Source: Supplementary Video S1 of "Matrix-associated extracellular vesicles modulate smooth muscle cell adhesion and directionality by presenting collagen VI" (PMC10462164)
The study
The authors culture human vascular smooth muscle cells and test how the extracellular matrix, integrin signalling and the actin cytoskeleton affect secretion of small extracellular vesicles, and what these vesicles do to cell adhesion and invasion.

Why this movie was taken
It is part of the work on where multivesicular bodies go and where they release vesicles. A live cell expresses CD63-pHluorin (greyscale), a pH-sensitive reporter on the vesicle protein CD63 that is described as fluorescing only when a multivesicular body fuses with the plasma membrane. Imaging is by TIRF, which shows the cell surface next to the substrate. The paper calls the thin protrusions at the cell edge filopodia-like structures. White arrows on some frames were added by the authors. A single panel is shown; the printed clock runs from 0 to 136 s over 60 frames (about 2.3 s apart if evenly spaced). No scale bar is visible, and the coating and treatment of this cell are not stated.

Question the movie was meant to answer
Can vesicle release be seen in these cells, and if so, where in the cell, including the filopodia-like structures, and what does it look like over time?

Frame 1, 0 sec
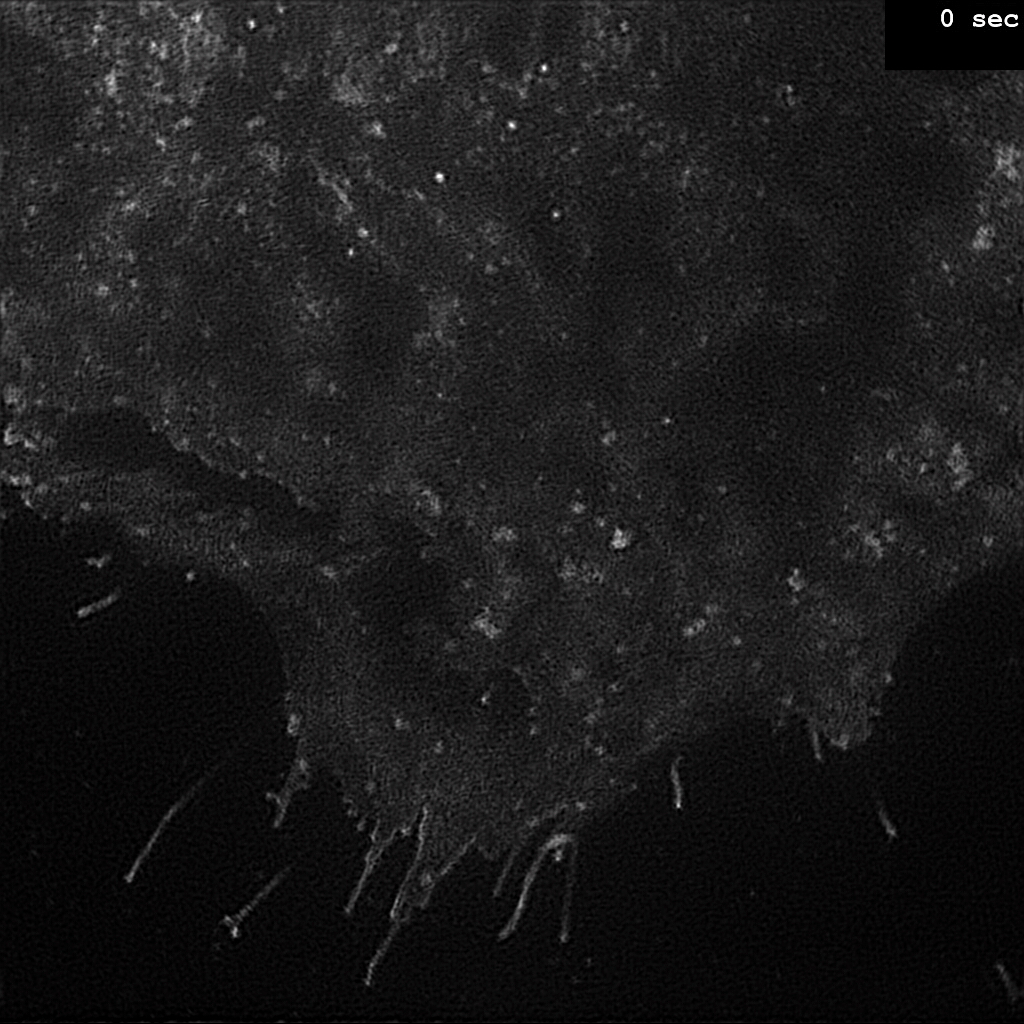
This is the underside of a vascular smooth muscle cell, a contractile, matrix-producing cell of the artery wall. It packs CD63 onto small vesicles inside multivesicular bodies, and when these fuse with the plasma membrane the vesicles are released as exosomes. The pHluorin faces the acidic lumen, where it is quenched. Fusion opens the lumen to neutral medium, so a release event should appear as a sudden local flash, fading as CD63 spreads through the membrane, vesicles drift off or the membrane is retrieved. Vesicles stuck to the matrix would stay bright. The movie tests whether and where such flashes occur.

At time zero the cell is spread, with smooth concave edges between anchored corners, as expected of an edge under actomyosin tension. Thin filopodia-like structures extend from the lower margin; some look cut off from the cell, probably because their bases rise out of the TIRF field, and some may be retraction fibres. CD63 already outlines the ventral membrane and these protrusions, so the reporter also shows a standing surface pool, not fusion alone. Compact bright spots and diffuse patches dot the cell base. They could be recent fusions, CD63 clusters or vesicles already deposited, and only their change over time can separate these.

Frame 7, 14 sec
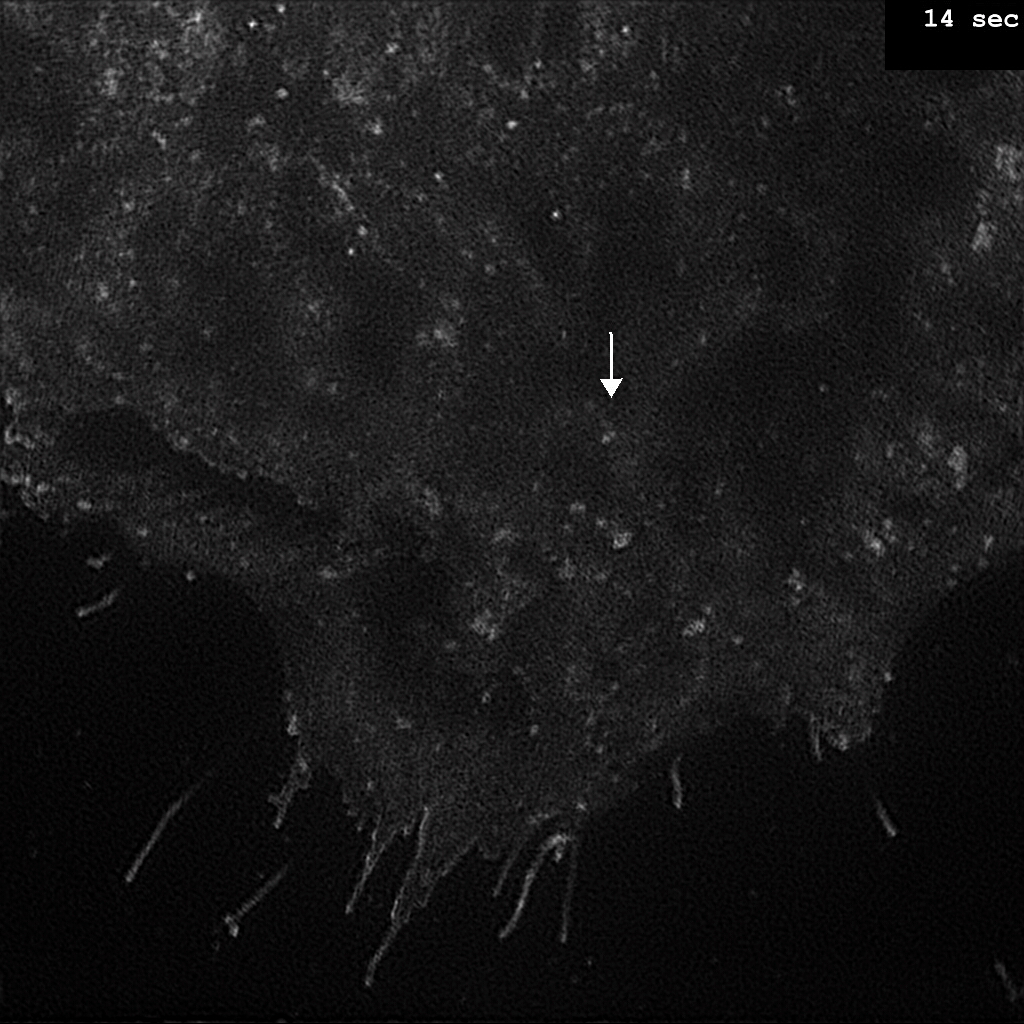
The cell probably released vesicles at one site on its central base, well behind the edge and its filopodia-like structures. A faint CD63 spot already sat at the arrowed site at 0 s. At 7 s the signal there rose abruptly and looked striped, probably because it changed while the image was being acquired; it was compact at 9 s and had faded close to its starting level by 14 s. This fits a multivesicular body opening and neutralising its lumen, then CD63 dispersing or vesicles escaping. The earlier spot could be a previous fusion at the same place or an existing surface cluster, and a moving bright structure remains possible.

Nearer the cell interior, one bright spot dimmed within about 5 s and another was gone by 14 s, while others persisted. The faders could be fusions begun before recording, or structures leaving the TIRF field. The filopodia-like structures kept their CD63 and position, with no clear flash.

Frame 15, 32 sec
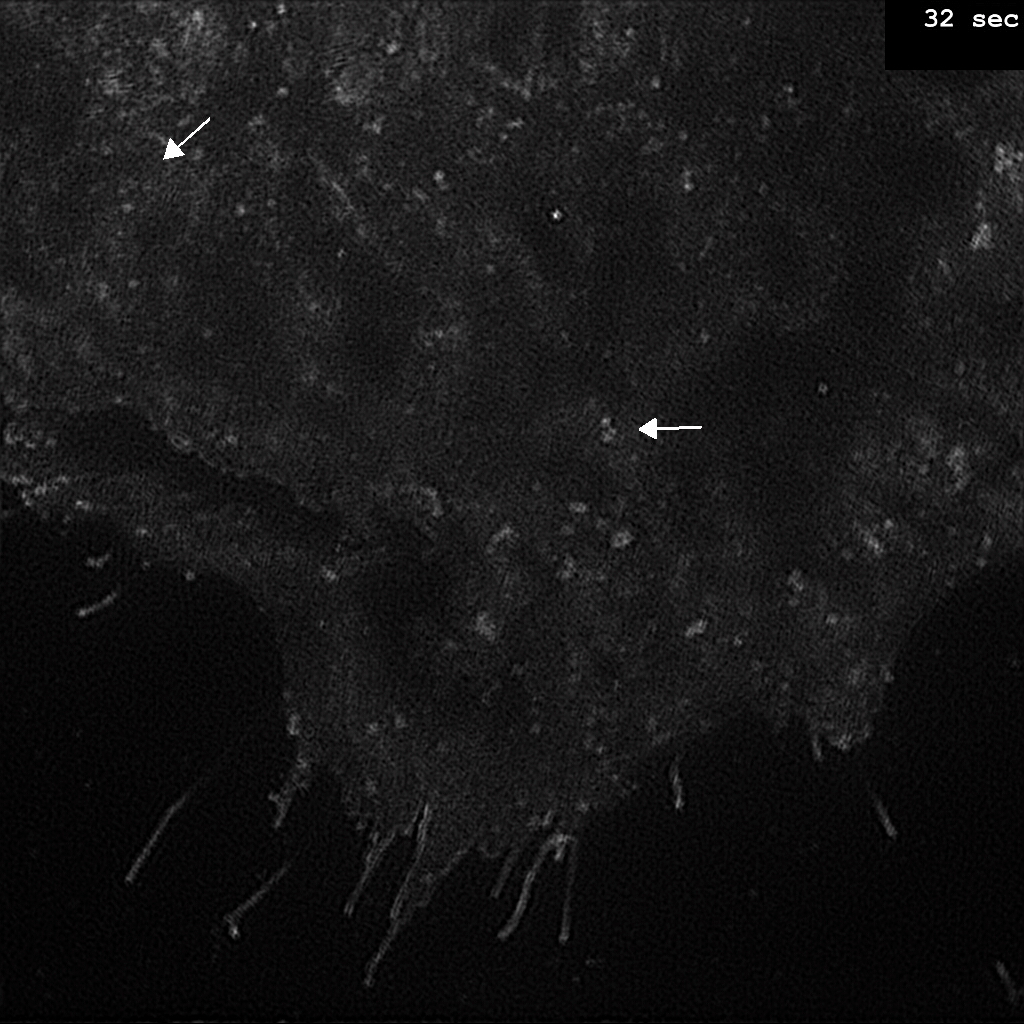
The cell probably released vesicles a second time at the same site on its central base. CD63 stayed faint there from 14 to 25 s, turned striped at 28 s, was clearly brighter and surrounded by a diffuse halo by 30 s, and at 32 s had dimmed into two small neighbouring spots. The stripes again suggest that the signal changed during acquisition, as expected at the start of a fusion. The halo fits CD63 spreading into the surrounding membrane, and the spots could be vesicles or CD63 clusters left behind. A return about 20 s after the first flash suggests either a preferred docking site used by another multivesicular body, or one body that resealed, reacidified and reopened. It makes a chance passing structure less likely, but a cluster moving in and out of the TIRF field could still flicker this way.

The authors now also mark a site deeper in the cell, where no distinct flash stands out yet. Two compact spots in the interior weakened, while many patches persisted, suggesting stable surface CD63. The filopodia-like structures again showed no clear flash.

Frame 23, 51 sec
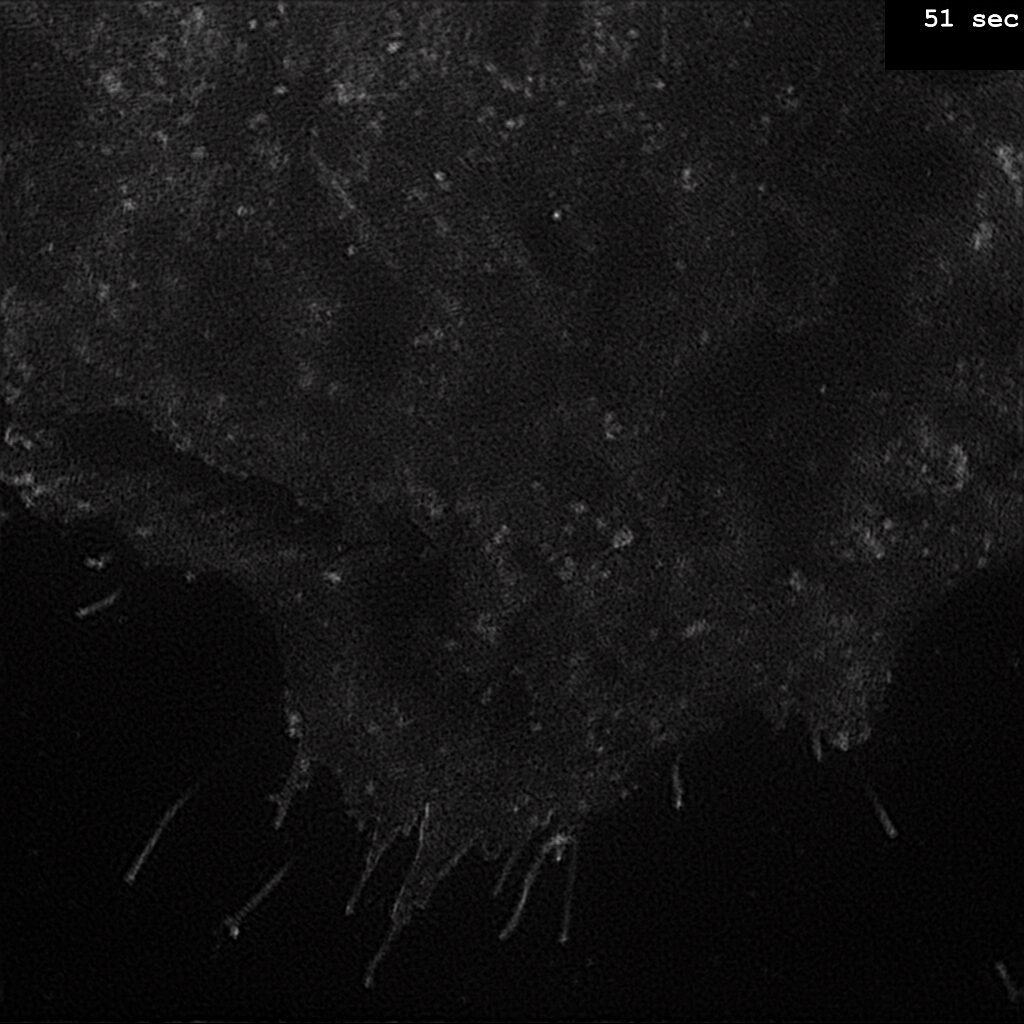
The cell probably fused a multivesicular body at a second site, deeper in the cell and far from the filopodia-like structures. CD63 there showed no distinct spot through 39 s, flared at 41 s, and by 44 s had fallen to a faint diffuse haze. The signal was striped, as at 7 s, again suggesting it changed during acquisition. Onset from near background fits abrupt lumen neutralisation better than a stable surface cluster drifting into view. The rapid loss suggests CD63 spread through the membrane or vesicles escaped. A small neighbouring spot, already faint at 32 s, looked somewhat brighter from 44 to 51 s; it may have captured some dispersing CD63, but vesicles trapped under the cell are possible.

At the first site, the paired spots weakened but some CD63 remained at 51 s, without another clear flash. That slower loss suggests retained CD63 or vesicles. The filopodia-like structures kept their surface CD63 and again showed no clear release.

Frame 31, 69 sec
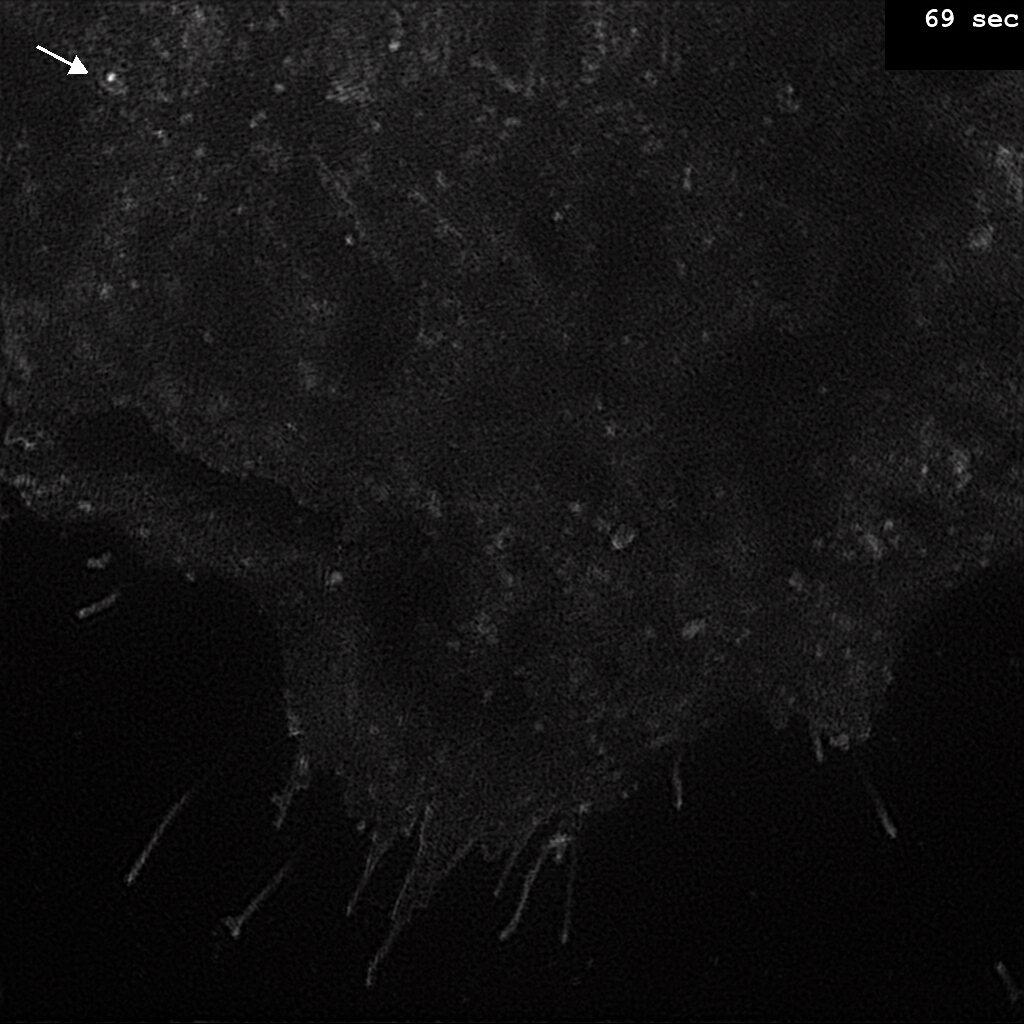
The cell brought up a compact CD63 spot at a third site, also deep under the cell body, but more slowly than at the first two, so fusion is less certain here. CD63 formed only a diffuse patch there from 51 to 62 s; a compact spot stood out by 65 s and kept brightening through 69 s, with the patch still around it and no spreading halo. Full opening of an acidic lumen should brighten abruptly. A climb over several seconds fits a narrow pore that neutralises the lumen slowly and holds the vesicles, or equally a non-acidic CD63 structure moving closer to the membrane over a pre-existing surface patch.

Elsewhere, a compact interior spot that was bright at 51 s had dimmed by 69 s, and several patches behind the lower margin weakened while others persisted. The uneven losses fit turnover of surface CD63, on top of a general dimming of the whole cell that is probably bleaching. The filopodia-like structures stayed in place, labelled but without a clear flash.

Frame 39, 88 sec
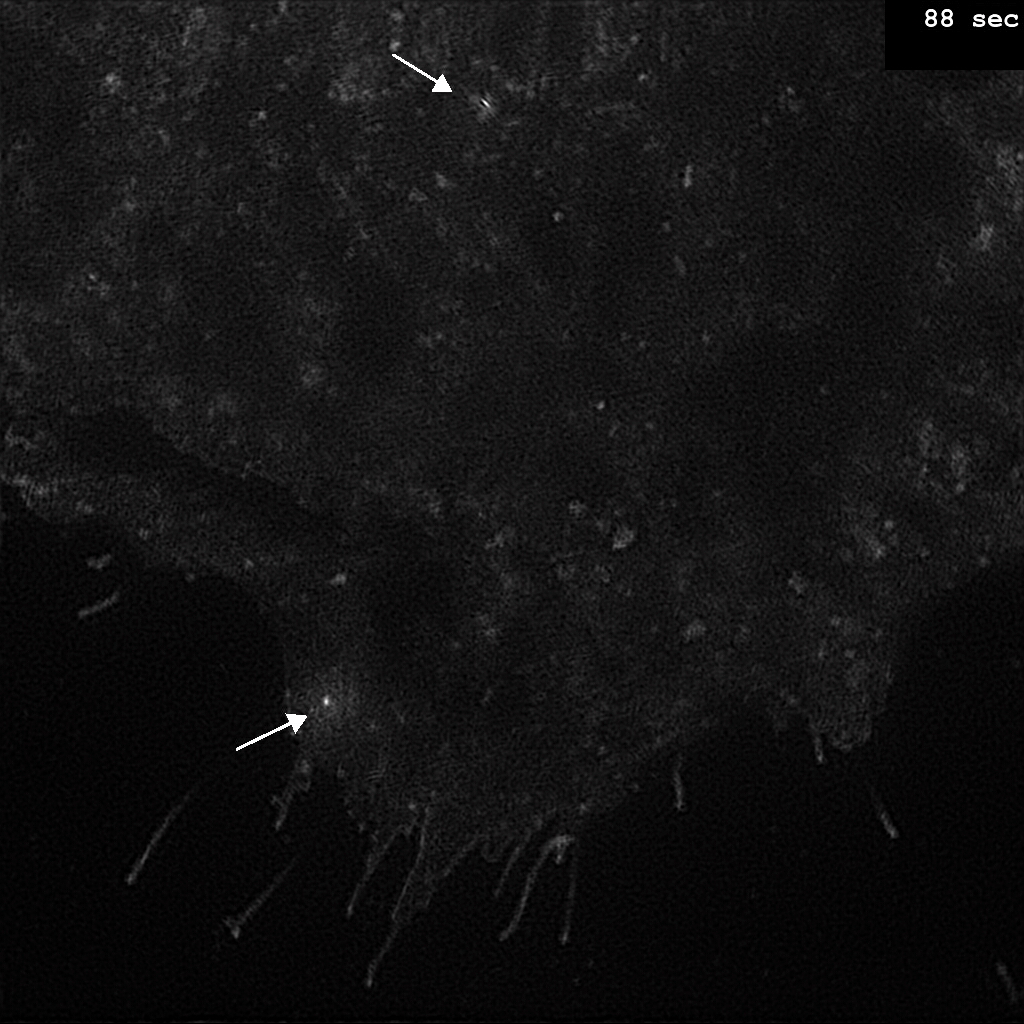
The cell probably fused multivesicular bodies at two more sites, starting within about 3 s of each other, one of them much nearer the edge than before. Just inside the concave margin, behind the base of a filopodia-like structure, CD63 showed no distinct spot at 81 s, a striped signal at 85 s, and by 88 s a compact bright spot inside a broad diffuse halo. This suggests two pools: CD63 from the body's limiting membrane spreading through the plasma membrane, and a core still held at the fusion site, perhaps the vesicles themselves. Some of the halo could be scattered light. Deep under the cell body, a second striped spot appeared between 85 and 88 s, too new to show its fate.

The third site's spot was bright to 71 s, sank almost into its patch at 76 s, and returned as a dimmer compact spot from 78 to 88 s. It never spread, so it behaves more like a held or docked structure shifting in the TIRF field than a completed release. On the central base, near the first site, a small steady CD63 spot became distinct from 76 s without any flash. Release therefore probably can occur near the edge, but the protrusions themselves still showed no clear flash.

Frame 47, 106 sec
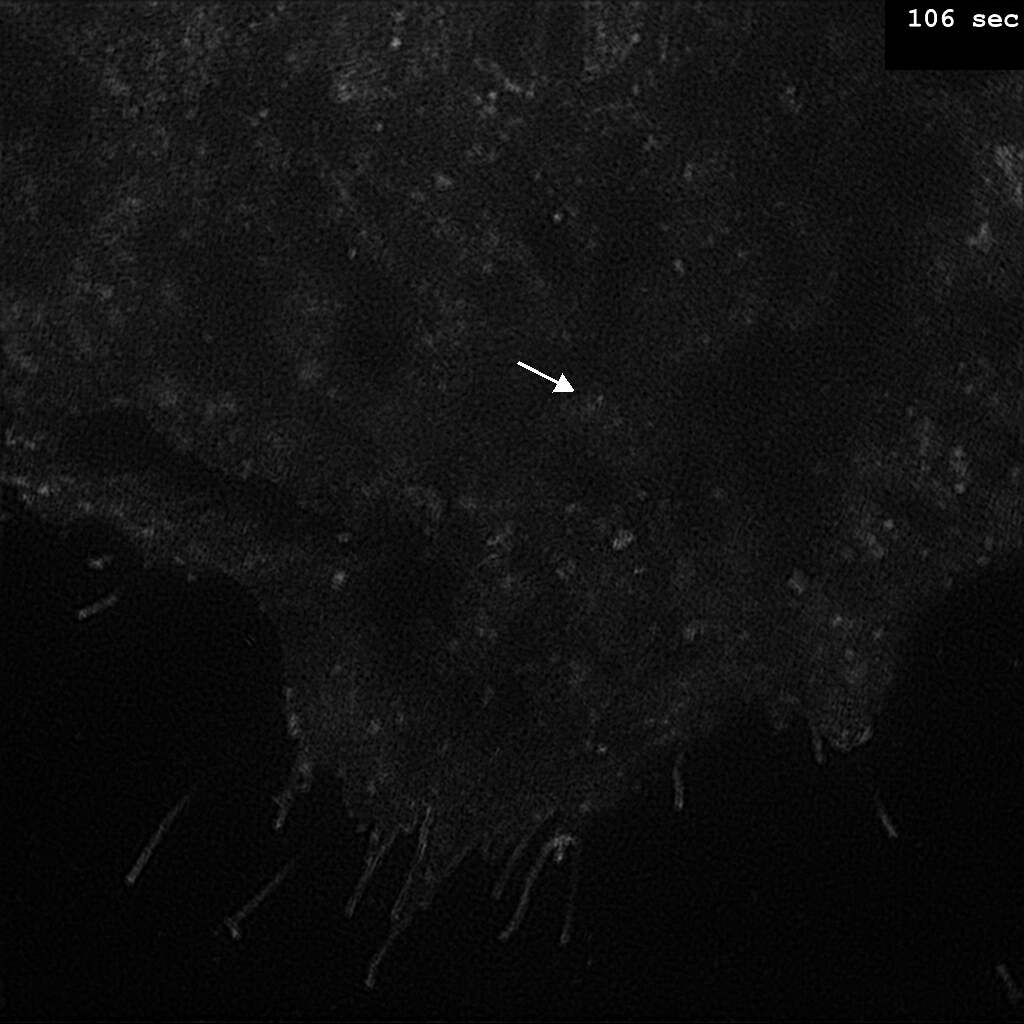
The cell probably released a multivesicular body's contents at the central site where a compact CD63 spot had sat for more than 20 s. That spot persisted to 101 s, flared with a striped signal at 104 s, and by 106 s was gone, replaced by a wider faint haze that had mostly faded by 108 s. Losing the old spot and gaining a wider haze at the same place suggests the two were linked: perhaps a docked, partly neutralised body opened fully, or a narrow pore widened, and its CD63 spread through the membrane. A surface cluster or held vesicles detaching could also produce this sequence.

At the near-edge site, the halo lost most of its strength by 90 s, while the core stayed almost steady from 90 to 97 s, then fell sharply at 99 s and was gone by 104 s. This supports a fast-spreading membrane pool and a core held for about 10 s, then let go. CD63 spots on the adjacent margin were much as before the flash, so they give no sign of having captured it. The deep site's flash resolved by 90 s into a small cluster of compact spots that was still there at 106 s, which could be vesicles trapped beneath the cell or CD63 clusters. The filopodia-like structures kept their label without a clear flash.

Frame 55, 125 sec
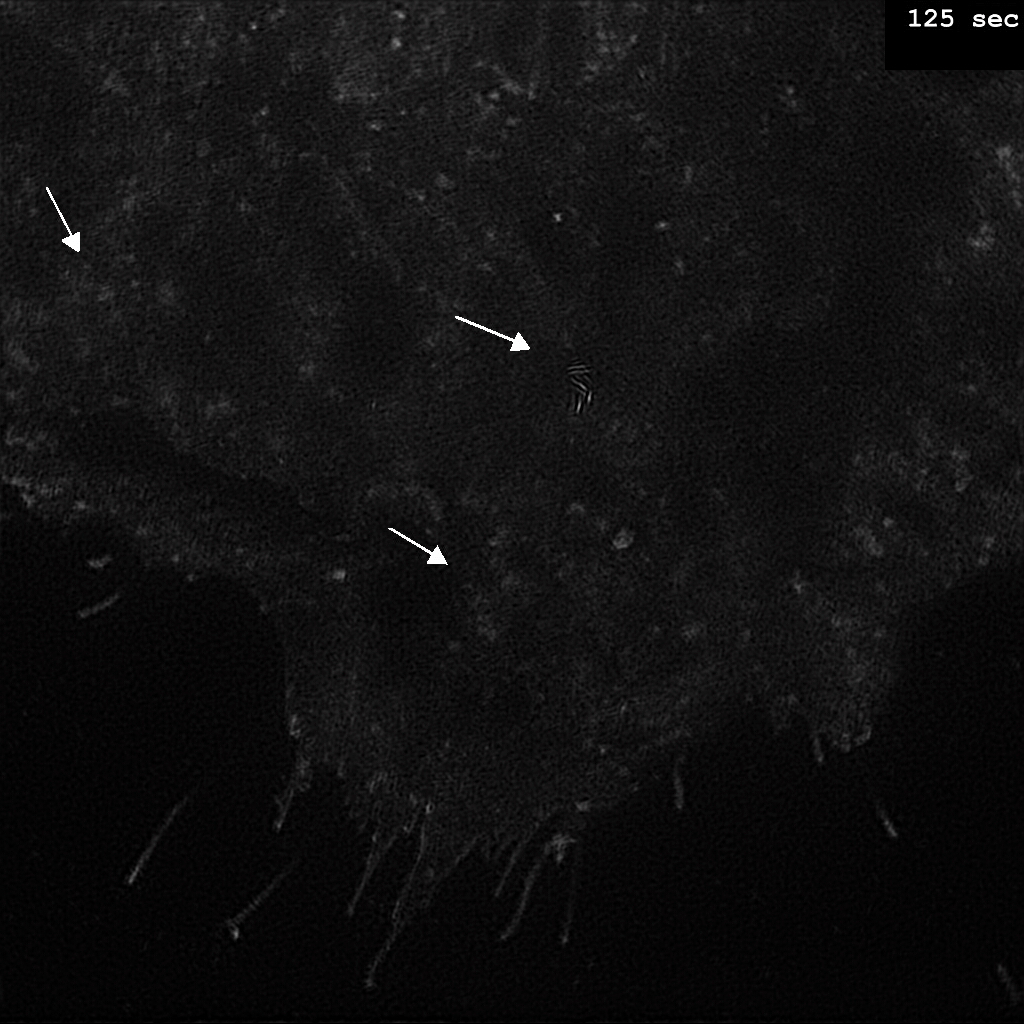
A CD63-bright structure appeared on the central cell base, close to the sites that flared earlier, and this one was probably moving. The haze from 104 s had faded by 113 s. A weak striped patch appeared at 118 s on the lower-margin side of those sites, and at 120 s a stronger one lay farther inward, perhaps the same structure after a rapid shift. By 122 to 125 s the signal was longer, with stripes of different orientation along its length, as expected if it shifted between exposures combined into one image. Fusion with vesicles then drifting in the narrow gap beneath the cell could explain this, but so could a non-acidic CD63 carrier moving inside the cell. Stripes alone therefore do not prove fusion; the earlier striped flashes that stayed in place and left a spreading haze or a retained spot remain better candidates.

Outside the cell, a small bright spot held one place on bare substrate beside the concave margin from about 108 to 120 s and was gone by 125 s, so particles outside the cell can briefly enter the TIRF field; whether it was a vesicle is not shown.

The authors mark two other sites, one toward the side of the cell and one nearer the lower margin, but neither shows a clear flash yet. Two compact spots behind the edge persisted, suggesting stable CD63 clusters or trapped vesicles. The filopodia-like structures remained labelled and in place, without visible release.

